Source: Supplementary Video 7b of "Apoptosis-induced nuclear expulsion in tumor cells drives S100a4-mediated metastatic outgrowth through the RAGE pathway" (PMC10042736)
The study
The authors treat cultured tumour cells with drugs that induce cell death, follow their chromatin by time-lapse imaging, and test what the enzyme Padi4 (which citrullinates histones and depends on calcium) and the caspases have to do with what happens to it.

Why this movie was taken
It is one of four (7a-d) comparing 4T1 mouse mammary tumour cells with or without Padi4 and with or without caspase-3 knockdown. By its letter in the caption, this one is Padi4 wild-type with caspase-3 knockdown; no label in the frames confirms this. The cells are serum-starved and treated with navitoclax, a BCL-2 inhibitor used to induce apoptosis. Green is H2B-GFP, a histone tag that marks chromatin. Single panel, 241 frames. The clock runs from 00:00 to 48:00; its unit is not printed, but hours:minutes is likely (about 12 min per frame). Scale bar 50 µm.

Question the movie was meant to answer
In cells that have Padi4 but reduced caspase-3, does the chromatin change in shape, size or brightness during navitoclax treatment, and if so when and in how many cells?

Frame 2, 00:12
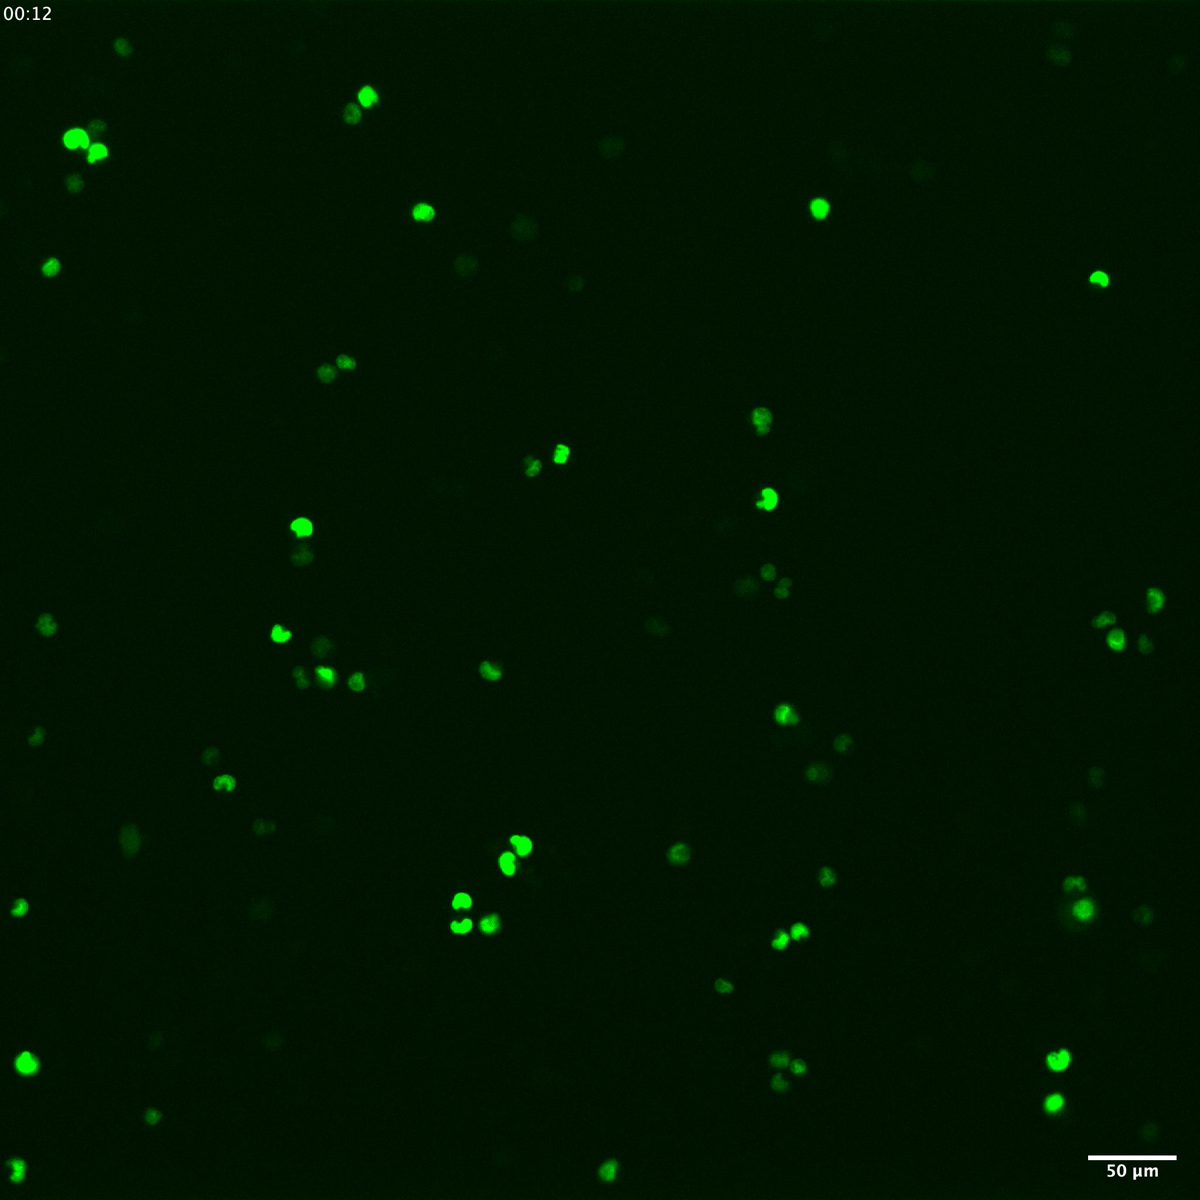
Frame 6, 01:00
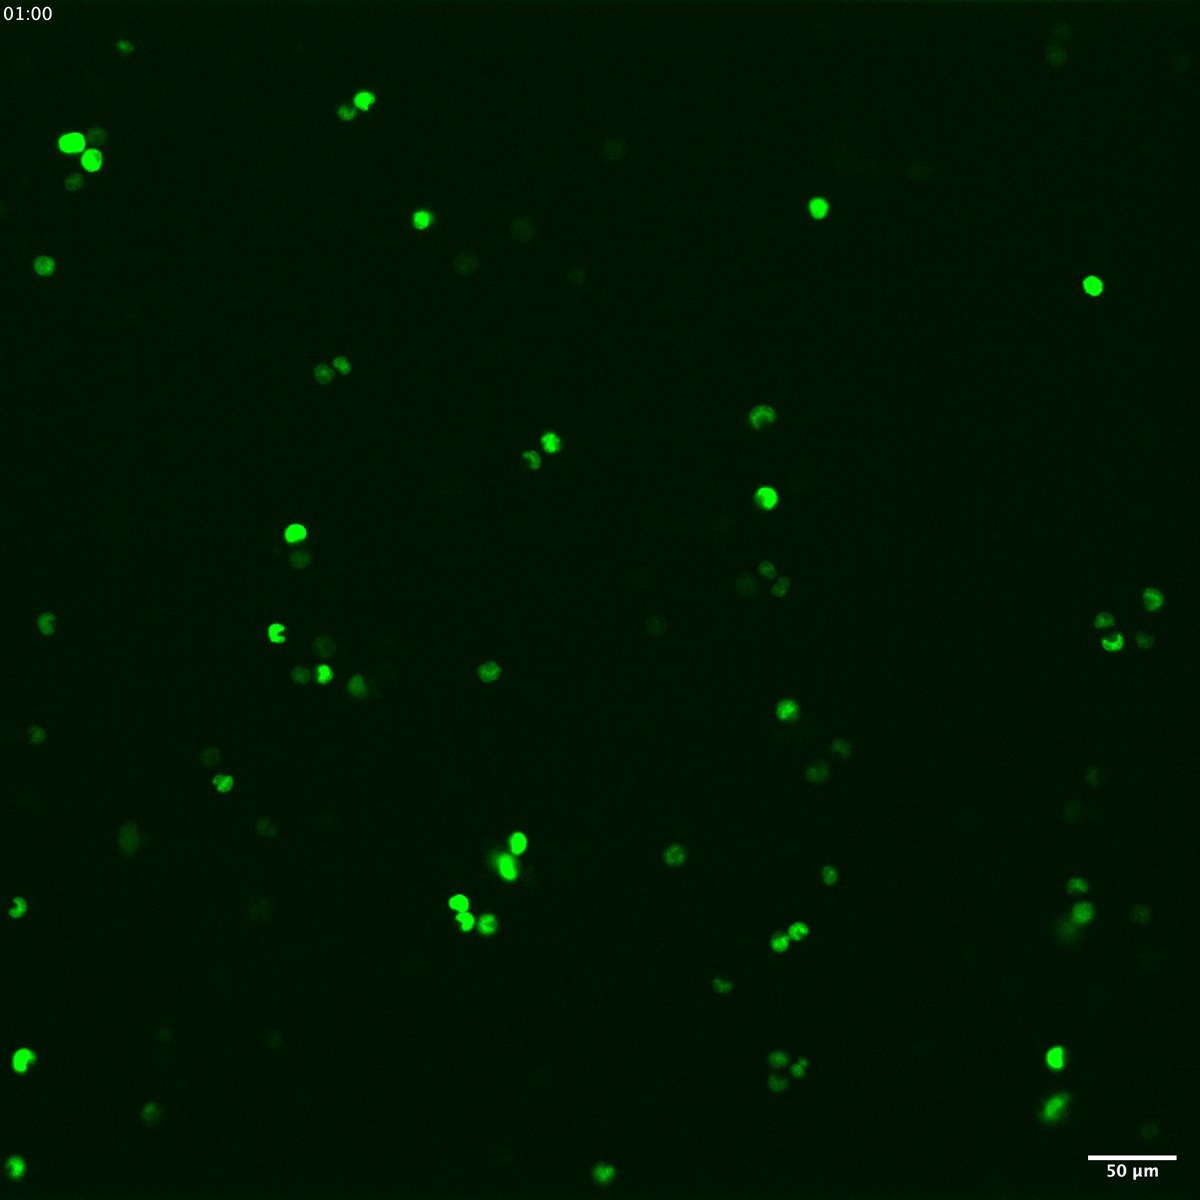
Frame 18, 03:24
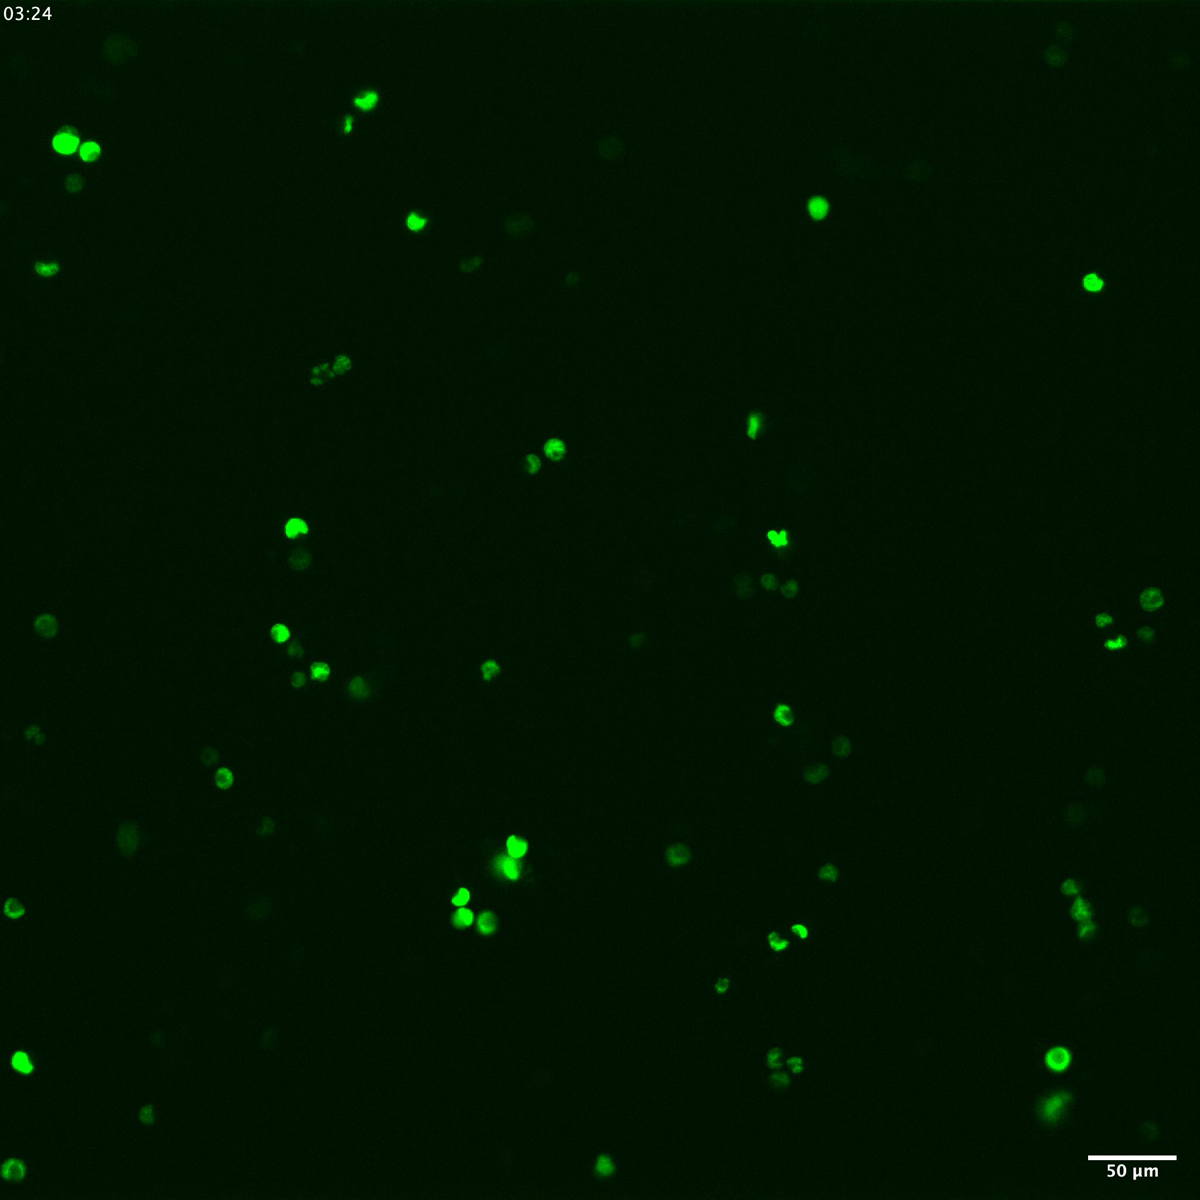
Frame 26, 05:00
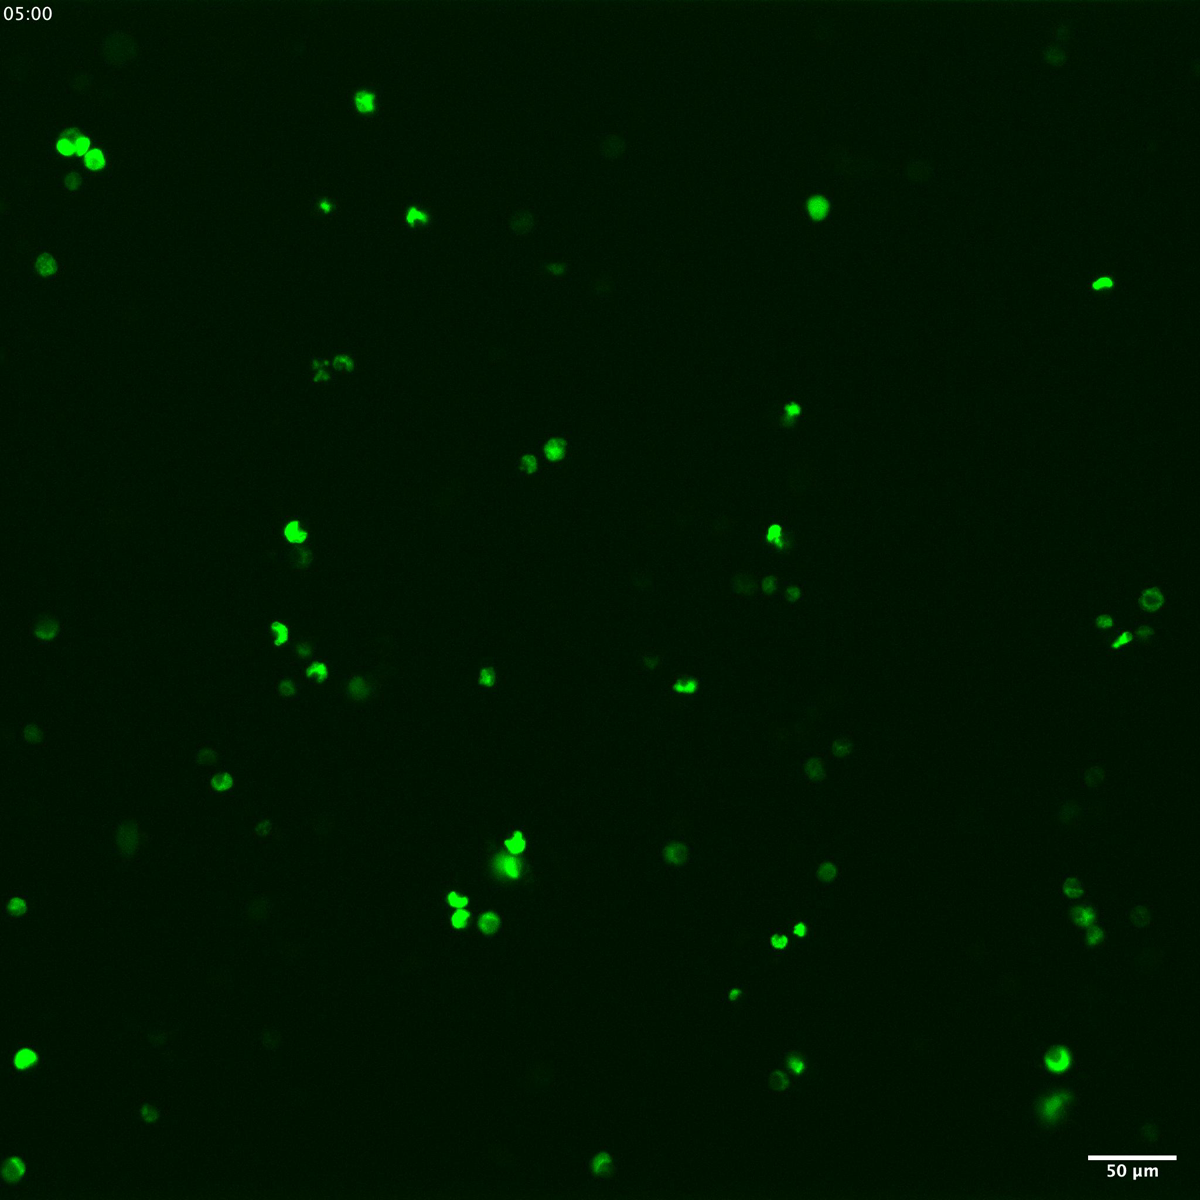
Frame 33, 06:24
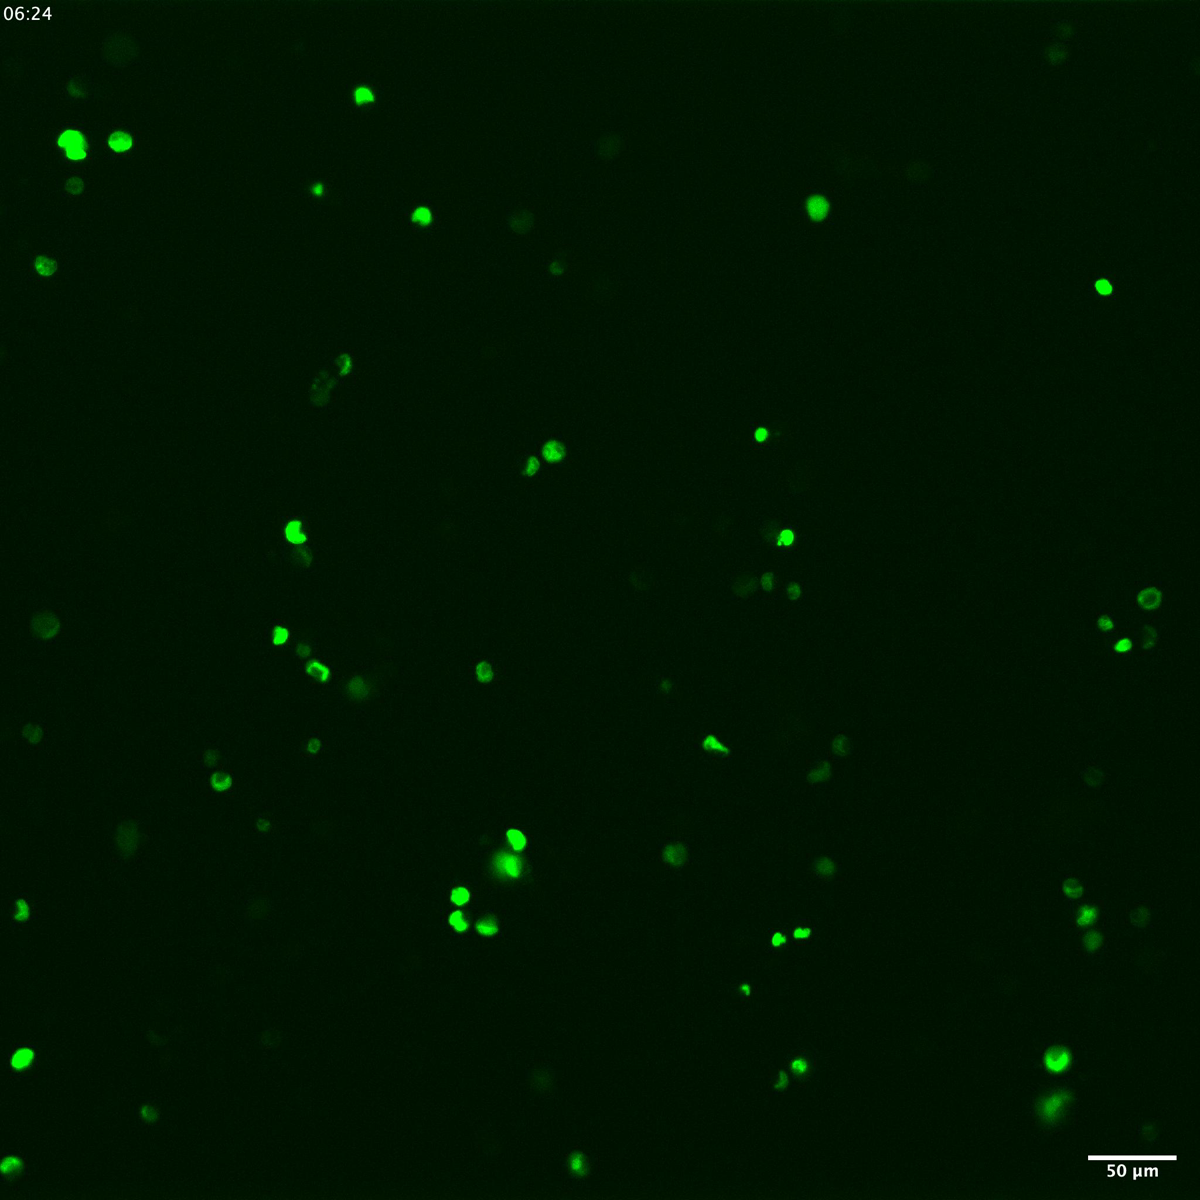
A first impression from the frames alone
Fragmented nuclei abruptly turn into one dispersed body, so condensation and breakup are not the end state. Frames: one nucleus is in pieces by 01:24 and is a faint even disc of about 20 µm by 03:24. The other is in pieces from about 03:00 and becomes a dim oval larger than the cluster of pieces between 06:12 and 06:24. Total signal is nearly kept at both steps while a neighbour stays sharp (notes). Established: apoptotic fragments usually stay dense for a long time, and secondary necrosis can admit calcium, which activates Padi4. Inference: fragments may decondense together when the cell membrane fails, possibly with Padi4 help; swelling or nuclease action could do the same. The two cells repeat the same order hours apart.

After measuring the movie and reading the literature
Broken-up dying nuclei suddenly swell into haze
Two dying tumour-cell nuclei that had broken into pieces each swelled, within one 12-minute interval, into a larger dim body, which is the 'nuclear expulsion after fragmentation' that the source paper itself describes.

When a cell dies by apoptosis its nucleus shrinks and breaks into dense pieces, which usually stay dense. The first reader saw two nuclei in the caspase-3 knockdown movie whose pieces suddenly became a dim body. Nothing in this movie reads calcium, membrane integrity or citrullination, so the cause in these two cells is untested.

The event itself is real in 2 of 2 named cells. The first was in specks from 01:36 to 03:00 and a smooth disc at 03:12; area rose from 116 to 202 um2, the peak fell five-fold and 77% of the signal remained. The second was in four to six pieces until 06:12 and an enlarged, lobed oval at 06:24, area 156 to 247 um2, 95% of signal kept. It was less uniform than reported: specks remained and its signal later fell. Neighbours stayed sharp and the first disc was still there at frame 200, so a focus shift is unlikely. The two were chosen because they dispersed; several lobed nuclei in the same field did not.

The companion movies put numbers on it. Of nuclei visibly in pieces at frame 18, 22 of 34 dispersed in the Padi4 wild-type movie with normal caspase-3, and 0 of 17 in the Padi4-null one (3 and 5 more were ambiguous). This was scored by eye, unblinded, one field each. Two results cut the other way. Twelve of 34 fragmented wild-type nuclei stayed compact or only dimmed, so dispersal is common but not the rule. And at least two Padi4-null nuclei that became lobed later did end in a haze or swollen body, so Padi4 favours the step without being strictly required. An automatic detector agreed in direction (6 events in 7a, 1 here, 0 in 7c and 7d), but it missed the second cell and the late Padi4-null cases.

The source paper says this outright. Its text and Fig. 1e,f describe nuclear fragmentation followed by nuclear expulsion in Padi4 wild-type cells. It links expansion to calcium, blocks it with chelators, draws the fork in Fig. 2m, and plots roughly 10-15% residual expulsion after caspase-3 knockdown, in EO771-LMB cells with Raptinal. Padi4 inhibition and loss are in Extended Data Fig. 1.

So the observation stands and is the paper's own phenotype, most likely seen in two cells that escaped the knockdown effect (inference). Whether knockdown blocks fragmentation rather than dispersal is open; two selected cells cannot answer it.

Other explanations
(1) Passive swelling after membrane failure (secondary necrosis), without Padi4. For: sudden change, signal mostly kept, at least 2 late dispersals in Padi4-null 7c. Against: 0 of 17 early-fragmented nuclei dispersed in 7c against 22 of 34 in 7a; the paper reports gasdermin processing in both genotypes and expulsion without it in iCasp9 cells. About 15%; membrane failure may also be the trigger upstream of Padi4. Untested here. (2) Focus or z movement. For: loosely attached cells. Against: single-frame step, disc lasting over 180 frames (cell 1), neighbours sharp. About 3%. (3) Overlap or loss of the cell. Against: same place, most signal kept. About 2%. (4) Nuclease digestion: cannot be separated; the later fading of cell 2 would fit.

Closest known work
PMC10042736 (source, opened): nearest. Same 4T1 line, drug and reporter appear there, and the same order of events; what is left is only that two cells in the caspase-3 knockdown field still do it, in line with the reduced but non-zero expulsion plotted in Fig. 2e. PMC12317086 (opened for passages; abstract): Padi4-dependent nuclear expulsion in apoptotic cancer cells; about protein content, not fragment dynamics. PMC6817590 (opened): calcium-activated PAD4 plus calpain decondenses nuclei in neutrophils and isolated MEF nuclei; similar proposed chemistry, not apoptotic fragments.

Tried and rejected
Focus drift, saturation and splice rejected for these frames; bleaching cannot make a one-frame jump in area. First detector gave mainly moving bright cells; second returned no output; third works on isolated cells but misses touching ones, so its counts are lower limits and its zeros in 7c and 7d are weak: it missed the late 7c dispersals seen by eye. The candidate finder includes non-fragmented nuclei, so I scored only those visibly in pieces at frame 18. My earlier wording that dispersal needs Padi4 is narrowed because of the 7c exceptions. One literature search on secondary necrosis found nothing closer than the source.

